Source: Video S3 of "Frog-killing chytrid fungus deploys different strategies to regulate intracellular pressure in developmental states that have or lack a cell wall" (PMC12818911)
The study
The authors use live imaging, changes in osmolarity and inhibitors to ask how Batrachochytrium dendrobatidis (strain JEL423) handles intracellular pressure in its wall-less zoospores and its walled sporangia.

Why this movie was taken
It is part of the basic description of untreated zoospores. The cell is held and flattened under an agarose pad in dilute salt buffer (0.1X Bonner's) and stained with the membrane dye FM4-64. Left: transmitted light (the paper shows bright-field with an inverted look-up table). Middle: FM4-64, apparently inverted so that darker means more dye. Right: overlay, FM4-64 in cyan. Point-scanning confocal, one frame every 5 s for 2 min (clock in min:s). Scale bar 5 µm. The files do not explain the open arrowhead.

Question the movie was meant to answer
Are the small round structures seen in transmitted light bounded by membrane, and what, if anything, happens to them over time?

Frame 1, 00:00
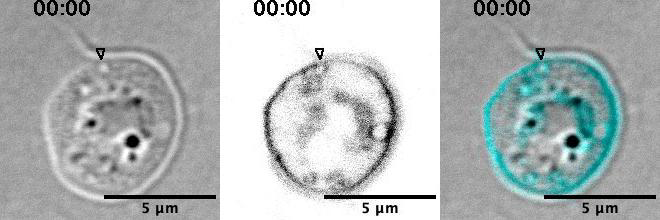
This is a Batrachochytrium zoospore, the swimming dispersal cell of the fungus, about 6 µm across here under the agarose. Its flagellum extends from the cell edge near the arrowhead. With no wall to resist swelling, a zoospore in dilute buffer should take up water by osmosis and must offset that influx or risk bursting. In many other wall-less freshwater cells, contractile vacuoles collect water and expel it through the plasma membrane in repeated cycles. The test here is whether this cell's small round structures are membrane-bound compartments, and whether they fill and empty.

At the start the cell is intact: FM4-64 outlines a nearly continuous plasma membrane. The dye also marks internal membranes, which curve around a dye-poor centre, probably the nucleus and the ribosome mass known from zoospore ultrastructure. The dense, refractile bodies in transmitted light are probably lipid globules.

The best vacuole candidate, about 0.6 µm wide, lies against the plasma membrane on the flank to the right of the internal membranes. Its dye-free lumen is bordered by stained membrane, as expected of a fluid-filled compartment. A smaller pale spot beneath the arrowhead also has dye around it, less distinctly. One frame cannot show whether either is changing size, so contractile activity remains a hypothesis.

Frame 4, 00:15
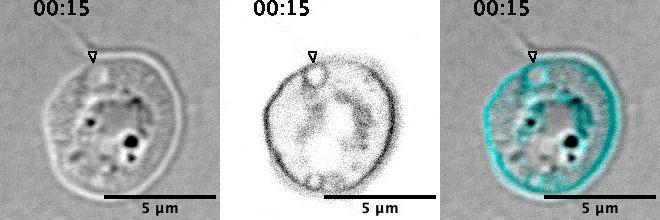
Vacuoles in this zoospore are emptying and filling, which strengthens the contractile-vacuole hypothesis. The right-flank vacuole disappeared within the first 5 s, in both membrane dye and transmitted light, while the plasma membrane beside it stayed intact and the lipid globules and internal membranes kept their place and sharpness. That fits rapid discharge through the plasma membrane better than a general loss of focus, although no pore is resolved. No stained remnant stays behind, so its membrane probably dispersed or joined the plasma membrane.

Beneath the arrowhead, near the flagellar base, the small pale spot gives way over 15 s to a round vacuole about 1 µm wide. Its lumen is hazy at 00:05 and ringed by FM4-64 at 00:10, when a smaller ringed compartment lies just below. By 00:15 the smaller one has gone, leaving a stained crescent on a larger, rounder vacuole, so the two probably fused while water entered. A second vacuole at the opposite end grows in step, from about 0.45 to 0.6 µm between 00:10 and 00:15, so these two sites are filling together. The cell outline barely changes.

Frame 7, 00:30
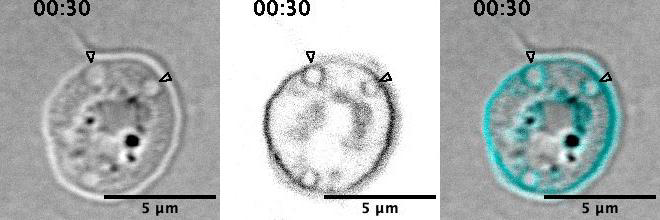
The zoospore is now filling a third vacuole as the first two pass their peak. At the new arrowhead, beside the plasma membrane between the flagellar base and the right flank, a diffuse FM4-64 patch appears by 00:20, with an irregular pale streak there in transmitted light. By 00:30 it has become a round, pale lumen about 0.6 µm wide, partly ringed by dye. The flagellar-base vacuole passed through the same hazy-to-ringed sequence, so small dye-rich membranes probably coalesce and swell with water, though single fusions are unresolved. This site lies about 2 µm along the cell edge from where the right-flank vacuole vanished, so it is a separate place.

The flagellar-base vacuole peaks at about 1.1 µm at 00:20, then shrinks to about 0.9 µm by 00:30 with its ring intact. The vacuole at the opposite end grows to about 0.8 µm by 00:20–00:25 and is slightly smaller, about 0.7 µm, at 00:30. Both may be starting to leak fluid slowly, nearly in step, while the third fills. None is lost in this interval.

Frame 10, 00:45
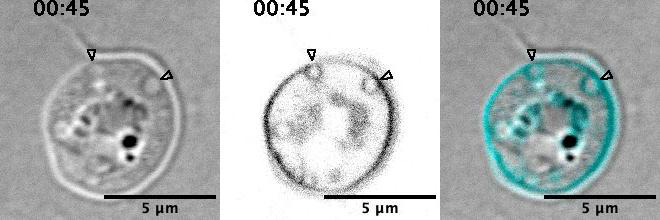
The zoospore is now emptying two vacuoles while others are filling or full. The flagellar-base vacuole shrinks steadily from about 0.9 to 0.6 µm, keeping its FM4-64 ring as it draws in against the plasma membrane. The vacuole at the opposite end shrinks over the same period, from about 0.7 to 0.45 µm, and is still ringed at 00:45. These two therefore drain gradually and nearly in step.

Meanwhile the third vacuole becomes a fully ringed compartment of about 0.7 µm close to the plasma membrane. On the left flank, an irregular pale area seen by 00:35 rounds up by 00:45 into a compartment about 0.7 µm wide with a faint dye border, so a new site is filling. Opposite changes within one cell argue against a simple focal shift, though individual vacuoles could still tilt out of plane. Water probably leaves the shrinking vacuoles through a narrow pore, perhaps pushed by cytoplasmic pressure, but no pore is resolved.

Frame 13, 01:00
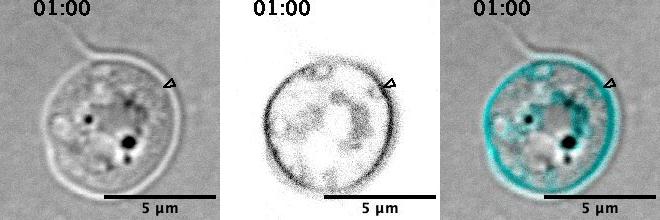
The zoospore finishes emptying two vacuoles, nearly empties a third and opens new ones beside them. Near the flagellar base, the shrinking vacuole is about 0.5 µm across at 00:50 and has lost its lumen by 00:55, leaving an FM4-64 patch against the plasma membrane. The opposite-end vacuole is last traceable at 00:55. The vacuole toward the right flank follows later: about 0.6 µm at 00:50 and a small stained remnant with a faint lumen at 01:00.

At the base and toward the right flank the dye stays as the lumen closes, so the membrane probably collapses in place. In Dictyostelium, contractile vacuoles likewise discharge by kiss-and-run and refill from tubules (PMC9344532).

By 01:00 a new ringed lumen, about 0.6 µm, lies roughly half a micrometre from the flagellar-base remnant; a pale spot was already there at 00:55. A small ringed compartment at the lower left also appears about as close to the collapsing opposite-end vacuole, which it briefly accompanies. New vacuoles therefore fill beside old ones, perhaps drawing on the same membrane. The left-flank compartment is round and faintly bordered. The overall outline stays nearly constant.

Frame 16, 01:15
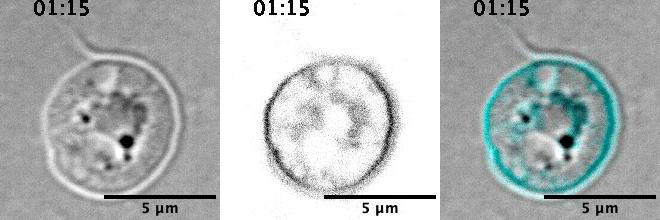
The zoospore fills new vacuoles near the flagellar base and at the lower left while the left-flank vacuole empties. The new base vacuole grows from about 0.6 µm at 01:00 to roughly 1 µm at 01:15, making simple movement into focus less likely. At 01:10 its lumen stretches inward toward a small pale area, and by 01:15 it is broader, probably because a neighbouring compartment fused with it, although the fusion is unresolved. The old dye-rich remnant still lies beside it, so the new vacuole fills next to the collapsed one rather than inside it, with local membrane to draw on.

The lower-left compartment enlarges slowly from about 0.5 to 0.6 µm and has a thin FM4-64 border against the plasma membrane.

The left-flank compartment shrinks by 01:05 to a small pale spot and is no longer distinct by 01:15, consistent with another gradual discharge, though its weak FM4-64 border makes a focal shift harder to exclude. Toward the right flank, the collapsed remnant still holds a tiny lumen at 01:05 and is a faint patch by 01:15, so its membrane probably disperses, or merges with the plasma membrane after all.

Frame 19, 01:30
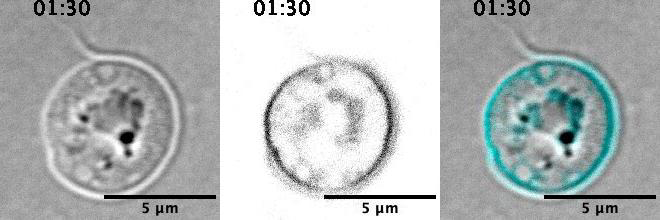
The zoospore switches the flagellar-base vacuole from filling to emptying while the lower-left vacuole keeps filling. The base vacuole rounds up to about 1.1 µm at 01:20, bordered by FM4-64, then falls to roughly 0.7 µm by 01:25 and changes little by 01:30. If it is roughly spherical, it loses about two-thirds of its volume in 5 s. It stays ringed against the plasma membrane, as expected if fluid leaves through a narrow opening there, although none is resolved. The earlier base vacuole peaked near 00:20, but this one formed beside its remnant, so the minute between peaks is the interval between neighbouring vacuoles rather than the cycle of one.

The lower-left vacuole continues its slow growth to a round compartment of about 0.7–0.8 µm with a thin membrane border. At the lower right edge, an FM4-64 patch gathers against the plasma membrane by 01:25 and a small pale spot is visible there at 01:30, the same beginning seen before earlier vacuoles filled. The cell outline holds steady, so water expelled by the sites probably roughly matches osmotic uptake.

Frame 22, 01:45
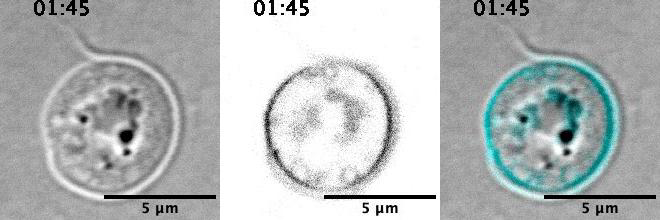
The zoospore fills a vacuole at the lower right edge while its flagellar-base vacuole drains and its lower-left one begins to shrink. At the lower right, the dye-rich patch opens into a small lumen by 01:35, which grows from about 0.45 µm to 0.6–0.7 µm by 01:45 and becomes ringed by FM4-64 beside the plasma membrane. This repeats the patch-to-ring sequence of earlier sites, so local membrane probably coalesces and swells there too.

The flagellar-base vacuole holds near 0.7 µm through 01:35, then falls to about 0.6 µm by 01:40 and 0.5 µm by 01:45. Its discharge has therefore been uneven, with a fast drop, a pause and then further slow loss, perhaps because the outlet narrows or inflow briefly balances outflow.

The lower-left vacuole stays full through 01:40, at about 0.8 µm, and is smaller and irregular at 01:45. One vacuole growing while two shrink argues against a shared focal shift, and the lipid globules and internal membranes stay similarly sharp. The cell outline barely changes.

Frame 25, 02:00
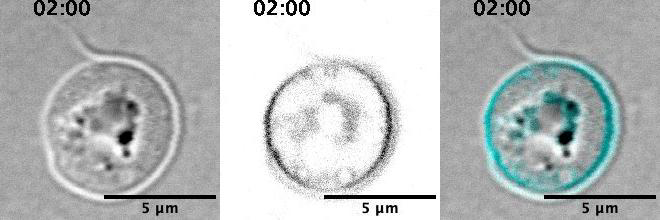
The zoospore ends the movie with two vacuoles finishing their discharge and one still full. The flagellar-base vacuole lingers as a small FM4-64-ringed lumen, roughly 0.45 µm across, through 01:55, then breaks up into patchy dye with ill-defined pale spots by 02:00. Its final emptying is thus slow, and the membrane again stays beside the plasma membrane, though whether those spots are leftover lumen or new filling is unclear. The lower-left vacuole breaks into smaller pale spots at 01:50 and is no longer distinct by 01:55.

The lower-right vacuole stays round and ringed at about 0.6–0.7 µm to the end, after sliding some 0.3 µm along the cell edge by 01:50. It shows no discharge here, so full vacuoles can wait beside the plasma membrane while others empty.

Over two minutes, the best-resolved round structures proved to be membrane-bound and to fill and empty at several sites while the cell outline stayed nearly constant. That is what contractile vacuoles balancing osmotic influx should do, although neither water flow nor pressure was measured here.

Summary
This wall-less zoospore probably offsets osmotic water entry by filling membrane-bound vacuoles near its surface and emptying them outward. A right-flank vacuole vanished between 00:00 and 00:05. Near the flagellar base, a hazy pale area in dye-rich membrane became a ringed vacuole, peaked at about 1.1 µm at 00:20, then shrank until its lumen was lost by 00:55. A vacuole at the opposite end filled and drained nearly in step with it. A third, toward the right flank, rounded up by 00:30 and was reduced to a remnant by 01:00. A left-flank vacuole filled by 00:45 and was gone by 01:15. New vacuoles then filled beside the two collapsed ones: a second flagellar-base vacuole peaked near 1.1 µm at 01:20 and had broken up by 02:00, and a lower-left vacuole grew slowly until 01:30–01:40 and was gone by 01:55. A lower-right vacuole filled from 01:35 and was still full at the end. FM4-64 patches stayed at the flagellar base and toward the right flank as lumens closed, so some membrane probably collapses locally and may be reused. The cell kept nearly the same size (mean radius within about 1%), as expected if expulsion balances uptake, although neither flux was measured.

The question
The movie answers the question clearly for the best-resolved round structures. They are bounded by membrane: FM4-64 rings the same pale lumens seen in transmitted light, most plainly at 00:20–00:30 (flagellar base), 00:30–00:45 (toward the right flank) and 01:20–01:30 (flagellar base again). They also change: of the two vacuoles marked by arrowheads at 00:30, one has lost its lumen by 00:55 and the other is a faint patch by 01:15, while others have filled. Some vacuoles grow while others shrink in the same frames, which makes focal drift an unlikely general explanation. The left-flank, lower-left and lower-right compartments have weaker dye borders, so their evidence is less strong. The movie supports contractile-vacuole activity but does not show water leaving, a pore or a role in controlling pressure.

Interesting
1. At the flagellar base and the opposite end, a new vacuole opened only 0.5–0.6 µm from a collapsing one, at about the time its lumen closed. Local membrane may be reused, or these may be preferred areas with several docking places. Confidence is moderate to low, from two cases in one cell. Faster volumetric imaging of many cells with a membrane marker would test this.

2. Discharge pace varied: the right-flank vacuole vanished within 5 s, the first flagellar-base vacuole took about 30 s, and the second dropped fast, paused and then drained slowly. In another movie of this study, at four frames per second, three vacuoles in control zoospores emptied in roughly 4–5 s each. Outlet width, cytoplasmic pressure or continuing inflow might set the rate. I am fairly sure the pace differs, but not why. Subsecond imaging during osmotic shifts and actin inhibition could separate these causes.

3. The left-flank compartment is distinct in transmitted light at 00:45–01:00 yet more weakly bordered by FM4-64 than the vacuole toward the right flank at the same time; the later lower-left and lower-right vacuoles are also weakly bordered, though the dye fades during the movie. Their membranes may exchange less with dye-accessible membrane, or may lie partly outside the confocal plane. Confidence is low. Z-stacks, a dye-loading time course and a V-ATPase marker would distinguish these.

